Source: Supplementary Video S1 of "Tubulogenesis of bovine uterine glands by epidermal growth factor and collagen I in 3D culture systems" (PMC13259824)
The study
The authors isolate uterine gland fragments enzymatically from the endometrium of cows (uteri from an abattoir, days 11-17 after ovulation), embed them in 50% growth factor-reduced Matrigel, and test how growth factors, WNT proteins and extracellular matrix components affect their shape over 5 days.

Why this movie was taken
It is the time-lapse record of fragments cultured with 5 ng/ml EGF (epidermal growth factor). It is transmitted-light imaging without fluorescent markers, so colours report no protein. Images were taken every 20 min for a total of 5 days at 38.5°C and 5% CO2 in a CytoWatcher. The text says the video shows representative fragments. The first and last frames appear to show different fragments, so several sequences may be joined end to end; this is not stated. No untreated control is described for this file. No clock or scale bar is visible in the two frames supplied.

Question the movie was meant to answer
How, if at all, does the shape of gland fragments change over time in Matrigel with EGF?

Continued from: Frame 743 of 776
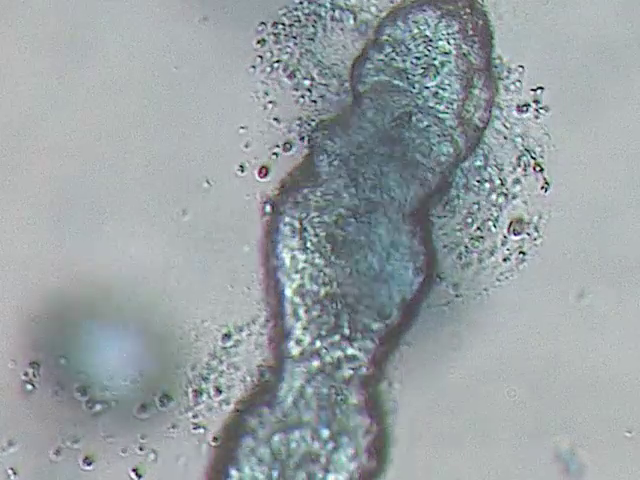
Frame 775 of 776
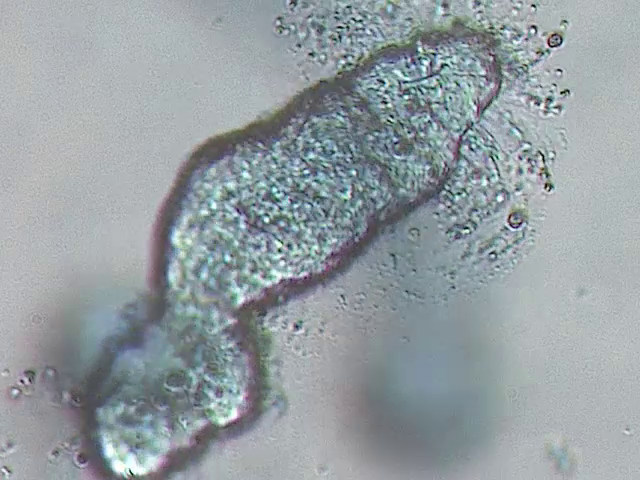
The gland epithelium stops its reversed advance and sweeps sideways, then unfolds into a smoother, two-segment rod. The rounded cap stays closed, so it is probably the true end; it draws in at first, then reaches partly back out. Meanwhile the middle moves steadily toward the flank with the old free-cell field, covering debris there, and the opposite end narrows and closes at the edge of view. If that is the tip and not a fold, the club has drawn back in, so the reversal was temporary. Joined cells are probably regaining traction on that flank while actomyosin retracts the club.

A step and notch form near the cap, then open into a broad, evenly focused segment, supporting the idea that the blurred middle was folded epithelium. A neck still marks off the club.

Small bodies stay on the vacated flank, fitting shedding. A blurred body appearing there could be another fragment or an out-of-plane lobe. Near the movie's end, the gland remains cohesive and motile, without lasting buds or a clear lumen; without a control, EGF's role is unproven.

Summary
The gland fragment is a cohesive epithelium that, without its stroma, probably reshapes itself by pulling on Matrigel and contracting actomyosin. The 776 frames hold about 362 distinct images, because each image is shown for two or three frames; this fits 20-min captures over 5 days, at about 9.3 min per frame, and gives the times below.

The fragment begins as a blunt-ended tube (frame 1). It folds into lobes by frame 101 (16 h) and stays compact but restless through frame 255 (39 h), with little net change in projected area. It then re-extends into a segmented rod by frame 353 (55 h) and later travels lengthwise in bouts, while its segments pinch and rejoin. After frame 353 it thickens far more than it lengthens. From about frame 687 (107 h) the rear sweeps sideways, the rod buckles, and travel apparently reverses briefly. At frame 775 (120 h) it is a thick two-segment rod with smooth ends. Throughout, small bodies gather along its flanks, consistent with shedding. Folds came and went; none became a lasting bud.

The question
The movie answers the descriptive part fairly well: shape changes greatly, but not as a steady progression. The tube compacts (frames 1 to 255), re-extends (frames 255 to 353), then migrates, refolds and thickens without settling into branches. Length rises to about 1.8 times the original tube by frame 353 and then stays near that value (about 1.9 times in frames 473, 621 and 775, if both true ends are in view in the last). Projected area keeps rising: about 1.0 times the original at frame 255, 2.1 at 353, 3.0 at 473 and 3.7 at 775, so mean width roughly doubles. Because frame 1 was also an extended rod, unfolding alone does not explain this, so net growth is likely, though flattening or hollowing could contribute.

The movie answers EGF's role not at all: one fragment was followed, without an untreated control. Lumen and cell number also remain uncertain. Overall, it is a partial answer.

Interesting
1. The whole gland translocates through the gel and reverses (frames 353 to 425, 517 to 615, 715 to 775), each end moving about a quarter of the gland's length in 11 h in the first bout. Collective migration with switchable polarity is my interpretation; movement is well supported, mechanism is not. In human mammary organoids in collagen, branches elongate by collective back-and-forth cell movement that generates tension and remodels the matrix [PMC8115695]; there branches advance, whereas here the whole body moves. Bead-based traction microscopy, live actin imaging, and ROCK or EGF receptor inhibitors could test it.

2. The tube compacts before it extends, then thickens at nearly constant length (frames 1, 255, 353, 775). Compaction may reflect lost stromal tension and sealing of cut ends, and the later phases regrowth. The sequence is clear here, its generality unknown. Many fragments with and without EGF, imaged in three dimensions with EdU and ZO-1 or laminin staining, would separate growth, polarity and unfolding.

3. Small bodies accumulate beside the gland and remain in vacated tracks (frames 473, 631, 775). They may be dying epithelial cells, contaminating cells, or debris swept up by movement. Shedding is moderately likely; their identity is unknown. Live caspase-3/7 reporters, with cytokeratin, vimentin and CD45 staining, could distinguish these.

